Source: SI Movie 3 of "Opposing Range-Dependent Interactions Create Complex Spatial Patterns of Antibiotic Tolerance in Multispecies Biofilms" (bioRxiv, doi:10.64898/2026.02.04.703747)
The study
The authors grow Pseudomonas aeruginosa and Staphylococcus aureus in paired microfluidic chambers and ask how two P. aeruginosa exoproducts, HQNO and rhamnolipids, affect S. aureus tolerance to tobramycin, and whether distance from P. aeruginosa matters.

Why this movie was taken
It shows the recovery phase with a P. aeruginosa mutant that cannot make rhamnolipids (ΔrhlA). S. aureus is in the right chamber, P. aeruginosa in the left (the caption says the left is not shown, but both chambers are visible in this file). Each chamber is 50 × 50 × 0.8 µm and holds a cell monolayer; a pillar wall between them passes diffusible compounds, and flow channels run along the outer sides. Cells had 3 h of tobramycin (58 µg/mL, 64× MIC) with RADA, a fluorescent D-amino acid that labels peptidoglycan; the movie follows removal of both. Phase contrast is grey, RADA magenta. Growing cells dilute the dye; non-growing cells keep it. Time-lapse interval 6 min; recovery about 20–24 h; no printed clock.

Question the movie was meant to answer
Do any S. aureus cells resume growth after treatment beside this mutant, and if so, when and where in the chamber?

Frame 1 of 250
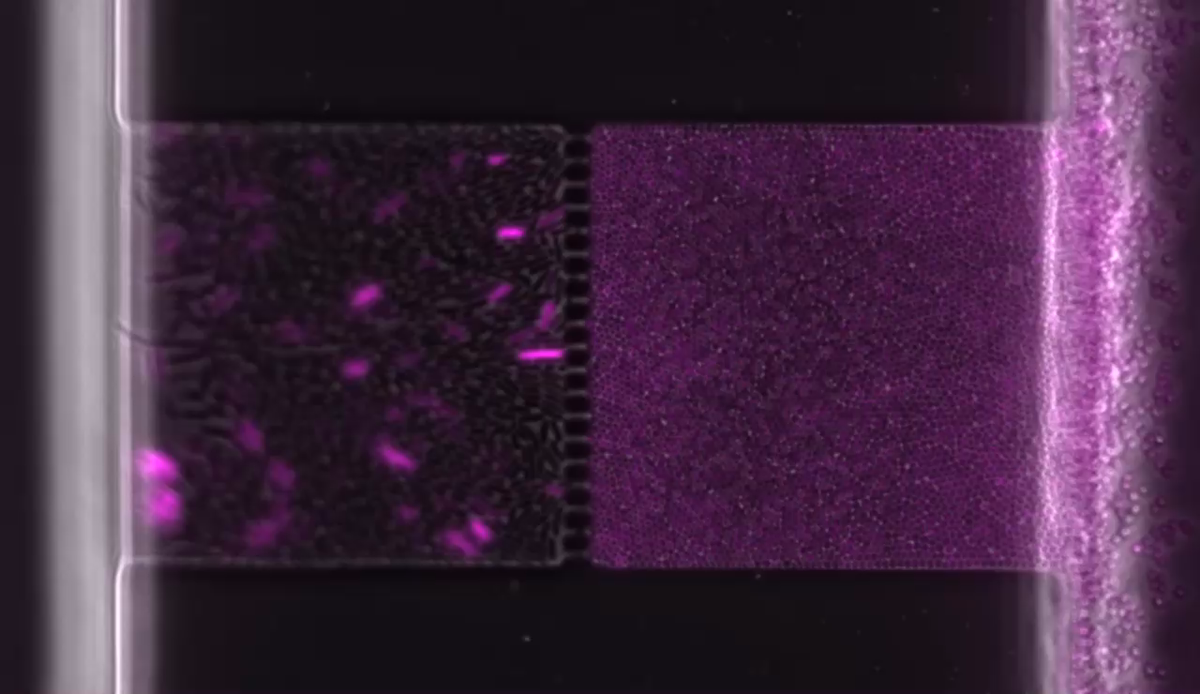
Two bacterial populations share diffusible chemistry across the pillar wall while staying physically apart. P. aeruginosa rods fill one chamber and S. aureus cocci pack the other as a near-crystalline monolayer, each fed from its outer flow channel, so S. aureus at the wall should meet the most exoproduct and those at the opening the freshest medium. In other work, HQNO blocks S. aureus respiration and lowers the proton motive force that drives tobramycin uptake, favouring tolerance, whereas rhamnolipids permeabilise the membrane and let the drug in. The ΔrhlA neighbour lacks rhamnolipids but should still make HQNO, so the test is whether any cocci survived and can regrow.

At the start of recovery, S. aureus carries RADA in its peptidoglycan throughout the monolayer, with only mild unevenness and no cleared patch that would mark dilution by growth. The cocci piled in the flow channel look brighter, probably because they lie in a deeper stack. Most P. aeruginosa are barely labelled, probably because the outer membrane limits dye entry; the few bright rods may be damaged cells. Retained label cannot yet separate dead cocci from dormant ones; only later dilution, enlargement or displacement of neighbours can.

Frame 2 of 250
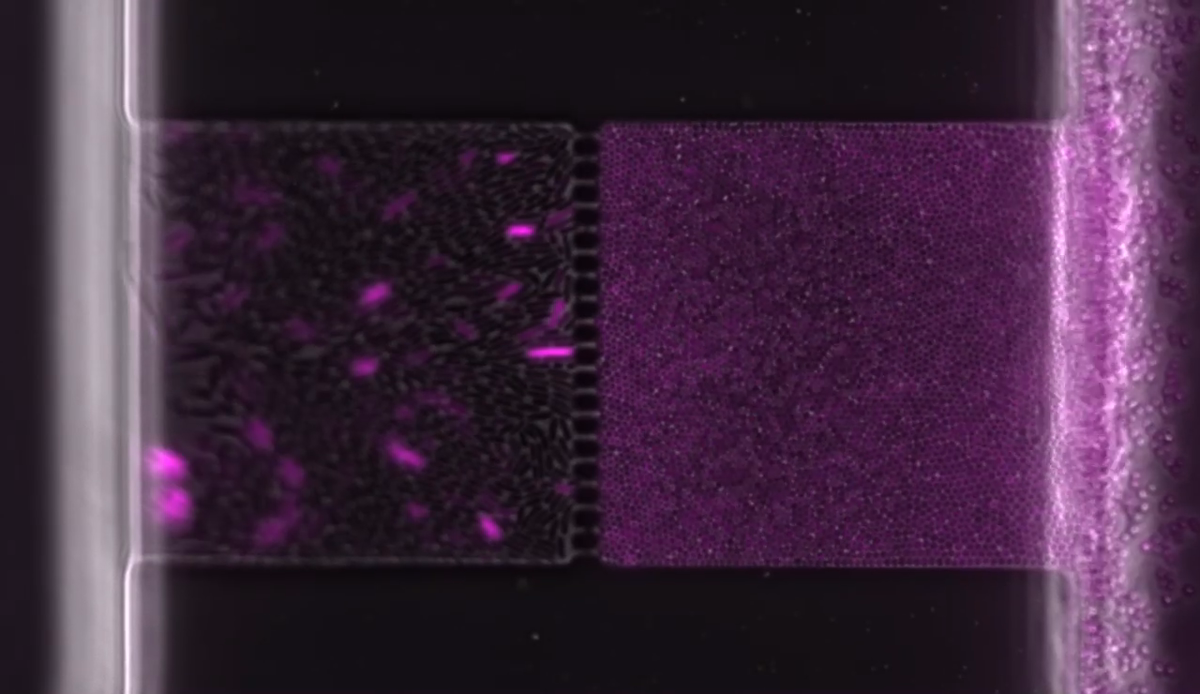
S. aureus is already on the move in the first six minutes after tobramycin and RADA are removed. Cocci in the middle band of the chamber shift toward the opening relative to the pillars, by almost nothing at the pillar wall and by roughly 0.5 µm or more farther out, while those along the top and bottom walls hardly move. Stage drift shifts both chambers equally, so this graded motion is a stretching of the monolayer. It fits cocci that are still enlarging or dividing, although one interval cannot exclude a mechanical relaxation after the medium change. The cocci keep their RADA with no cleared patch, as expected, because even an untreated coccus would dilute its wall label only slightly in this time.

P. aeruginosa shows only small local changes. One of two adjacent RADA-bright rods near the bottom of the chamber, toward the pillars, is gone while its partner remains; it may have lysed or moved out of focus, and one interval cannot decide. A thin thread at the outer opening, possibly a filamentous cell, has swung to a new angle, probably bent by flow. Most other bright rods hold position relative to their neighbours, so there is no clear sign of the population expanding yet.

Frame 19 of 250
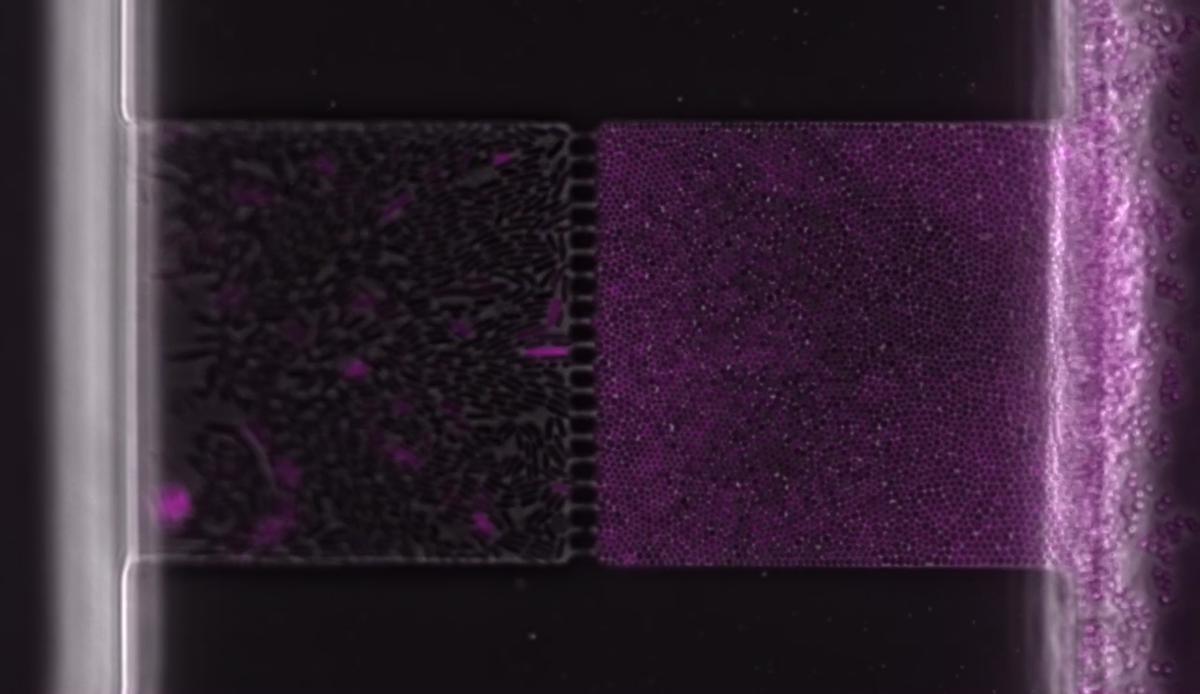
S. aureus in the middle band of the chamber has been expanding steadily through the first 1.8 h of recovery. Cocci about 18 µm from the pillars drift toward the opening at 2.5–3 µm/h and those about 37 µm away at 8–10 µm/h, whereas those along the top and bottom walls move at less than 1 µm/h. Cell spacing near the opening stays close to 0.9 µm, so swelling alone cannot supply this outflow; division is probably already adding cells. RADA falls by about a third in mid-chamber, in a diffuse band reaching toward the outer half, but only by a fifth to a quarter along the pillar wall. The smaller loss is not evidence of growth, because cocci without P. aeruginosa, which do not regrow, fade by about as much in the companion movie and move at only about 1 µm/h or less. No discrete dark clone is visible yet. The outflow also slows slightly, so some of it may be residual growth of cells that will still stop.

The P. aeruginosa population looks as if it is deteriorating rather than expanding. Several bright rods, mostly near the pillars, lose their label abruptly within the first hour, and one of the pair at the outer opening fades away, while most others dim gradually in place, more than the cocci do. Dilution by growth should shift them, and bleaching alone should dim the cocci similarly, so lysis or washout of dye held in damaged cells is more likely. Gaps now open between rods, consistent with cell shrinkage or loss. HQNO supply may therefore be falling, though this movie cannot measure it.

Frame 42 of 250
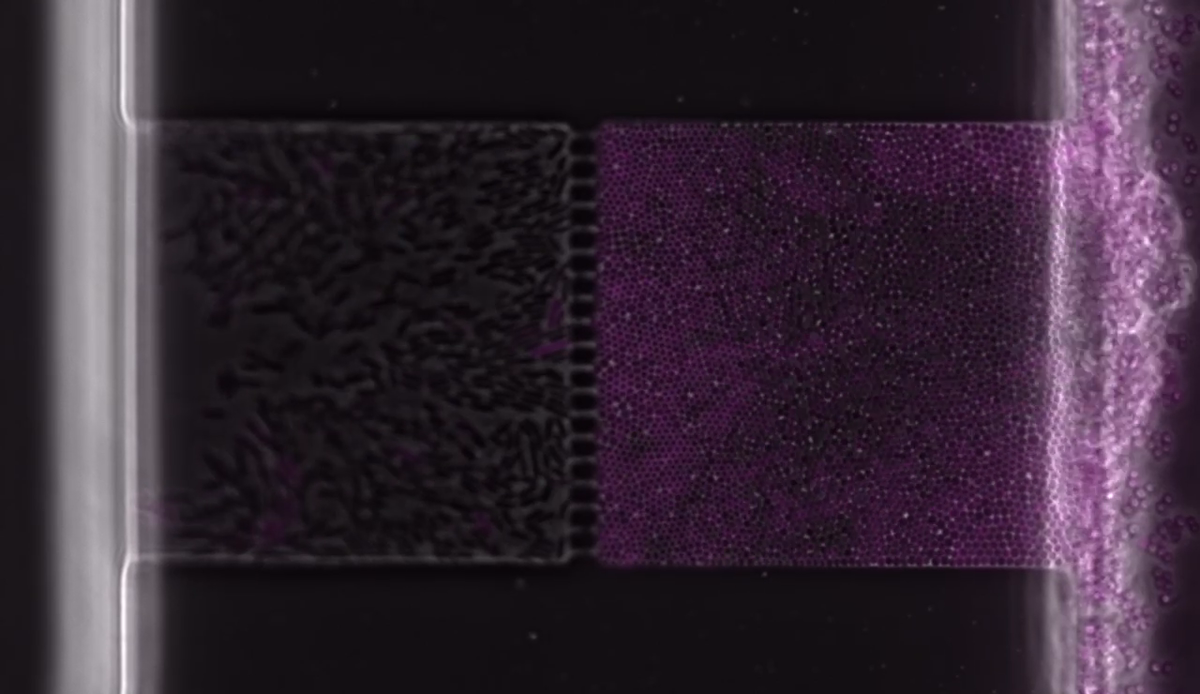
S. aureus is growing across a broad part of its monolayer by about 4.1 h. The faint dim band has deepened and widened into a label-poor sector running from mid-chamber to the opening, while cocci along the pillar wall, in the outer corners and along the bottom toward the opening keep more RADA. Cocci in this sector keep moving outward, at about 6–8 µm/h some 37 µm from the pillars, so dilution and extrusion are seen together and growth explains both better than dye leakage or focus. The outflow slows until about 3 h and then picks up again toward the opening. One guess is that some tobramycin-damaged cocci stop growing while survivors gather pace. The first small, darker spots appear inside the sector, at the bottom of mid-chamber and, faintly, near the pillars. From about 3 h, pale cells also appear at the mouth of the sector, and the labelled mass in the channel beside it bulges outward, as expected if progeny spill out, although growth within the channel biomass could add to the bulge. Cells that keep label may be dead or still dormant.

P. aeruginosa continues to decline: its remaining bright rods fade, and rods thin out most toward the outer opening, leaving wide gaps. Lysis, detachment or dispersal could each cause this. HQNO supply probably falls, which might ease S. aureus respiration, but this movie cannot test that.

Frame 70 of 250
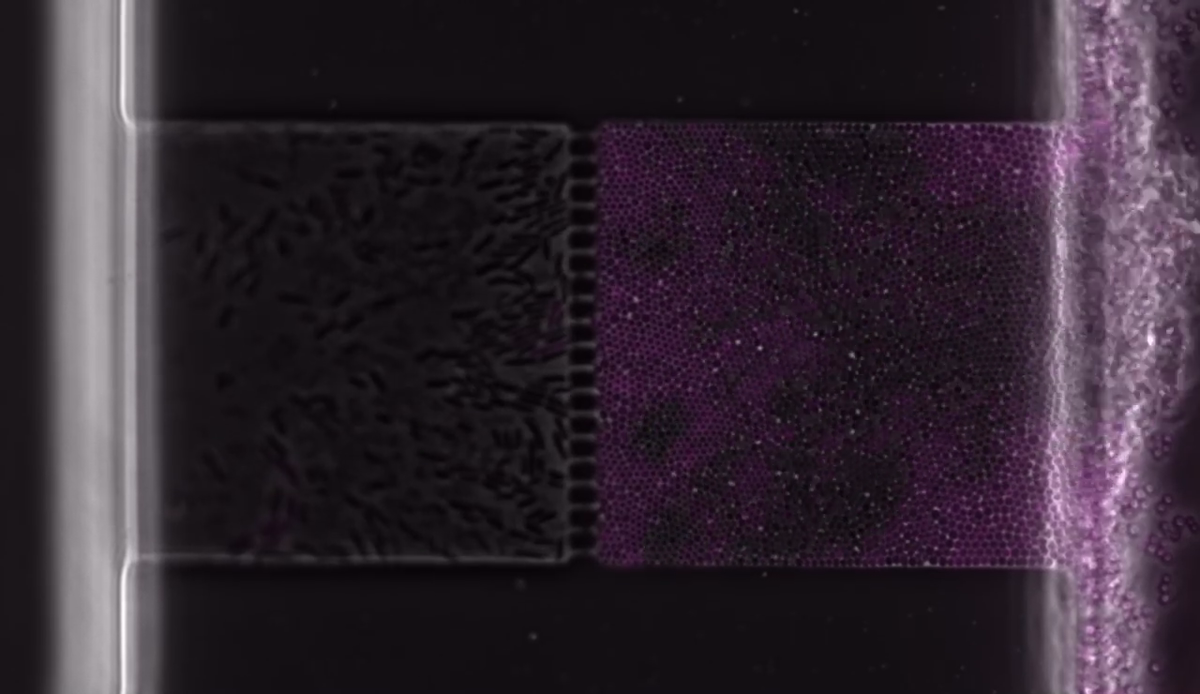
By about 6.9 h, S. aureus regrowth has resolved into several separate clones, strengthening the case that survivors are scattered through the monolayer and wake at different times. Within about 10 µm of the pillar wall, a lower RADA-poor island is distinct by about 5 h and an upper one by about 6 h, while the patches at the top and bottom of mid-chamber widen; about a third of the chamber is now strongly depleted of label. Leakage or bleaching should not clear such discrete islands beside labelled neighbours, so local clonal growth is likelier. Cocci nearest P. aeruginosa therefore probably include survivors, with a longer lag than those mid-chamber. The outflow of cells continues, but it is still slow near the pillars, about 0.7 µm/h some 8 µm from the wall. Label persists in the outer corners and in streaks between islands, where cocci may be dead, dormant or simply pushed aside.

The channel biomass turns paler and its edge frays and reshapes, consistent with unlabelled progeny replacing labelled cells as flow shears the mass; the earlier bulge does not last.

P. aeruginosa thins further, remaining densest at the pillars; many rods lose phase contrast where they lie and leave pale outlines, suggesting lysis.

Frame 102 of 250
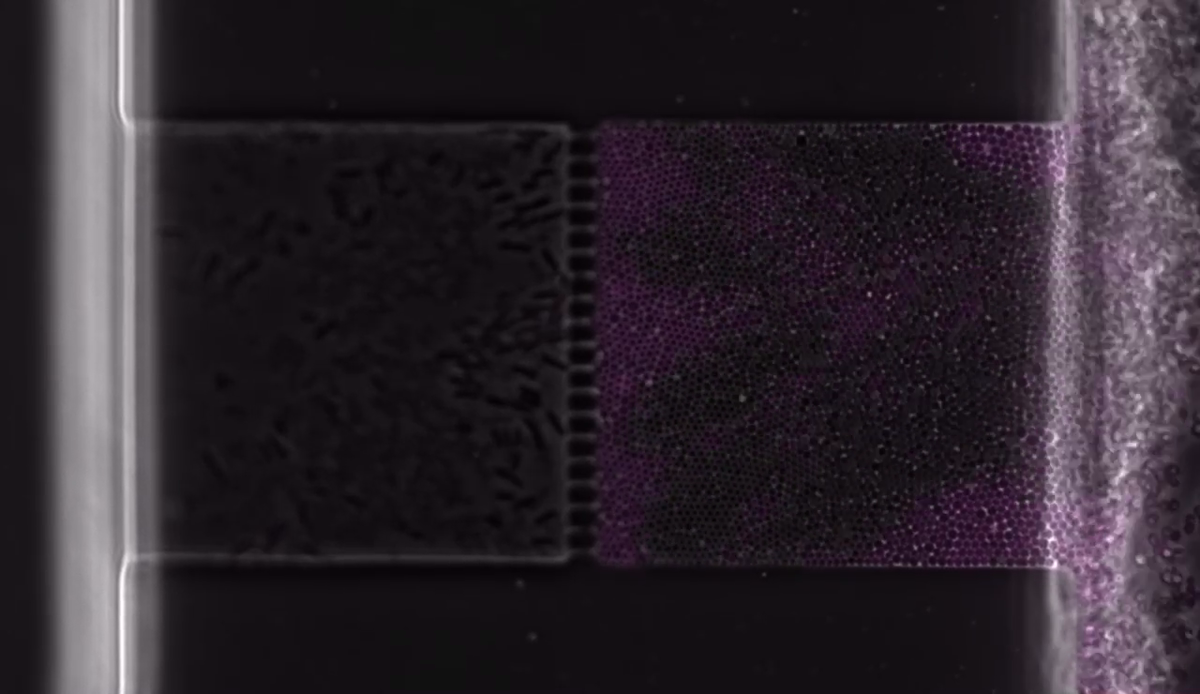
S. aureus regrowth now dominates its chamber by about 10.1 h, because the surviving lineages have expanded until their clones meet. The RADA-poor islands near the pillar wall enlarge and fuse with the mid-chamber patches, supporting the idea that survivors near P. aeruginosa recovered later. Labelled streaks between clones shift toward the opening while they thin and fade, as expected if growing cells push their neighbours outward.

Label survives mainly in cocci along the pillar wall and in the two shrinking outer corners. These cocci have probably grown little, but geometry matters too: growth at mid-chamber cannot flush cells backed against the pillars, and side-wall friction may hold those in corners. Retention therefore does not prove that proximity to P. aeruginosa killed them. Corner cocci also look larger than RADA-poor progeny, perhaps because they are division-arrested or swollen.

The channel biomass broadens and pales, consistent with vigorous growth there. P. aeruginosa keeps losing distinct rods, leaving mostly a sparse group by the pillars.

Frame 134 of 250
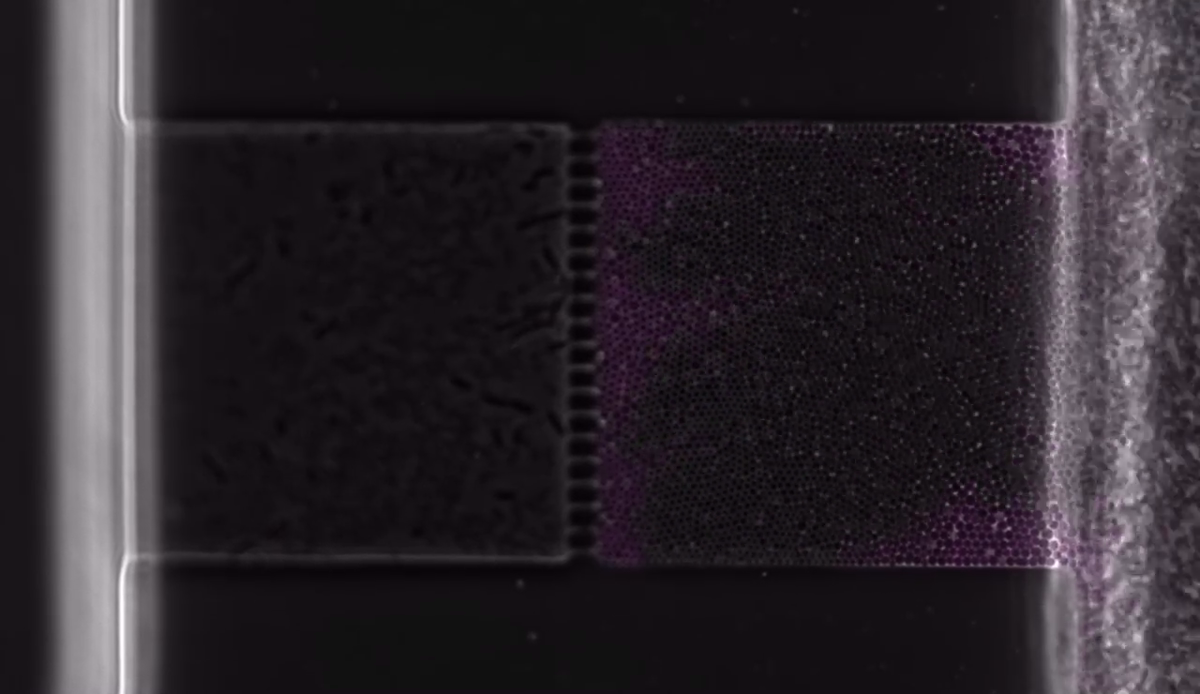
S. aureus progeny have taken over nearly all of the mid-chamber by about 13.3 h, and the remaining question is which cocci never rejoined growth. The last labelled streaks between clones fade or are carried out by about 13 h, leaving label in zones at the pillar wall and in the corners. Outflow has meanwhile accelerated, to about 5 µm/h some 17 µm from the pillars, as expected from clones that keep enlarging. Growing lineages push outward through the centre, while the edges stay sheltered from the flow of cells.

In the lower outer corner, enlarged, RADA-rich cocci keep their honeycomb packing while small, RADA-poor cells trim the cluster's edge; the upper corner cluster shrinks too. They look like bystanders, probably dead or division-arrested. Cocci at the pillar wall keep label in patches that thin slowly. Poor flushing can hold them there, but their retained dye still argues that they have divided little.

The channel biomass expands over loose labelled cocci and loses most of its RADA, consistent with unlabelled growth plus washout. P. aeruginosa retains only scattered distinct rods, even beside the pillars, so HQNO supply is probably low.

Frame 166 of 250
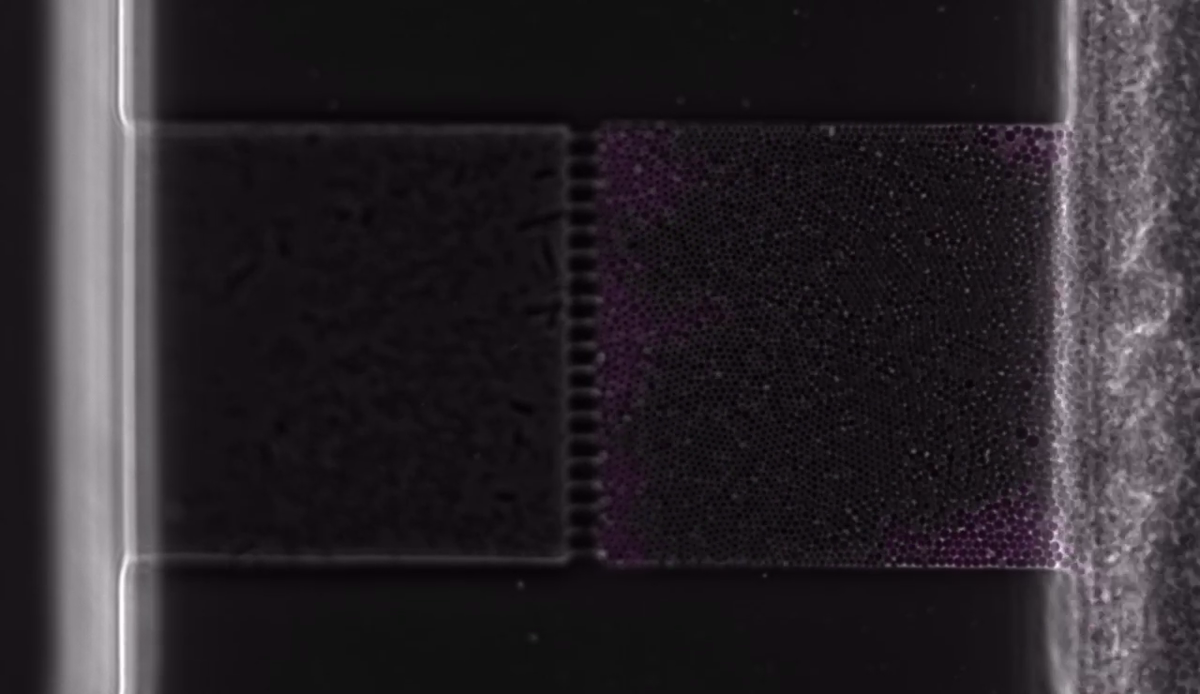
By about 16.5 h, S. aureus keeps growing, although little label is left to show it: RADA-poor progeny hold nearly the whole chamber, and the remaining labelled cocci are worn away mainly at their margins. Cells about 17 µm from the pillars now drift toward the opening at roughly 6 µm/h and those about 8 µm away at more than 1 µm/h, twice as fast as around 5–7 h, so growth continues and has reached the zone close to the wall. The labelled tongue reaching from the pillar wall toward mid-chamber retracts, and the wall patches thin gradually, consistent with late division beside them, slow flushing or wall turnover. The upper corner cluster shrinks, while the lower one becomes more compact but keeps its enlarged, labelled cells, probably dead or arrested.

Two enlarged cocci just inside the opening stay nearly in place throughout, so outward flow does not carry every cell; they are probably wedged or stuck. Because the progeny have already diluted their dye and fill the space, RADA can no longer show how fast they grow; only their outflow can.

The channel biomass loses nearly all remaining label and keeps changing shape without steady expansion, suggesting growth roughly offset by shear. P. aeruginosa loses a few more distinct rods and shows no regrowth.

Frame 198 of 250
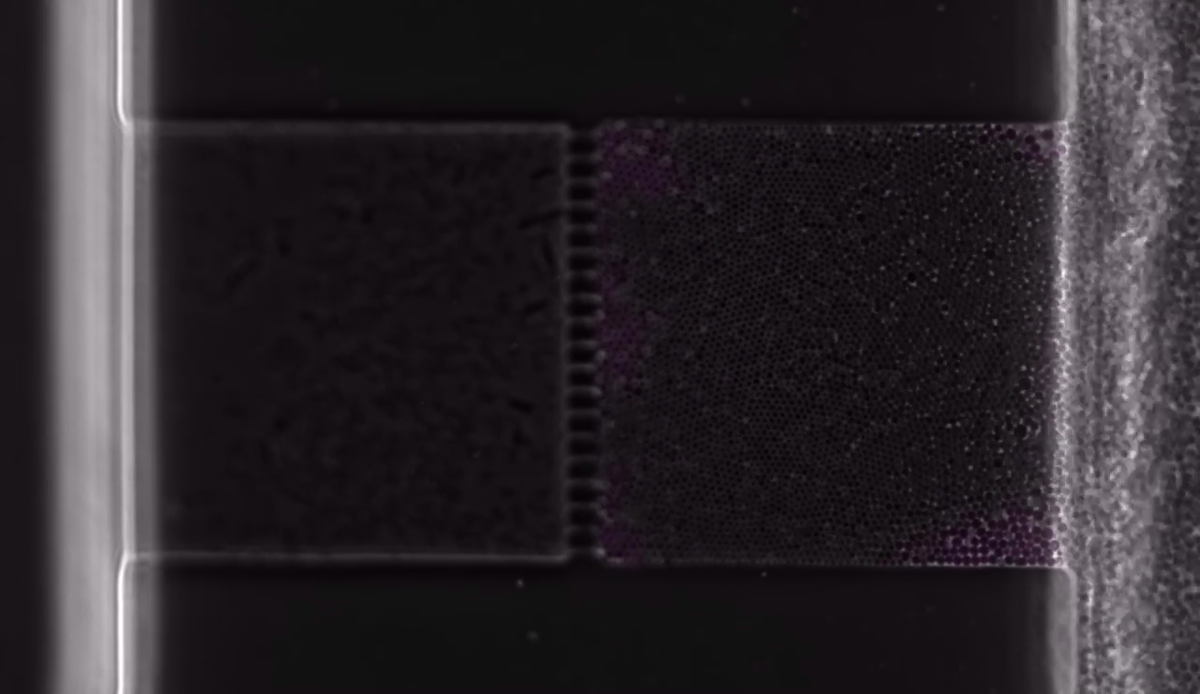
S. aureus keeps replacing its last RADA-rich cocci with RADA-poor progeny at about 19.7 h, still by slow erosion. Along the pillar wall, the mid-wall tongue is lost and the remaining label breaks into weaker patches, strongest in the upper corner. Late division, gradual displacement, wall turnover and bleaching could all contribute, so this thinning does not prove that these cocci woke up.

At the opening, the upper corner cluster shrinks to a small remnant. The lower cluster loses mainly its inward tip, where small progeny take over, while its core keeps enlarged, labelled cocci in the same honeycomb. Those core cells have probably died or stayed arrested; nearby growth shows that fresh medium alone does not revive them. One of the two wedged cocci disappears early while its partner stays, so the pair was not permanently trapped.

The channel biomass loses its last obvious labelled cocci near the lower corner and spreads more evenly. P. aeruginosa barely changes, with no sign of regrowth.

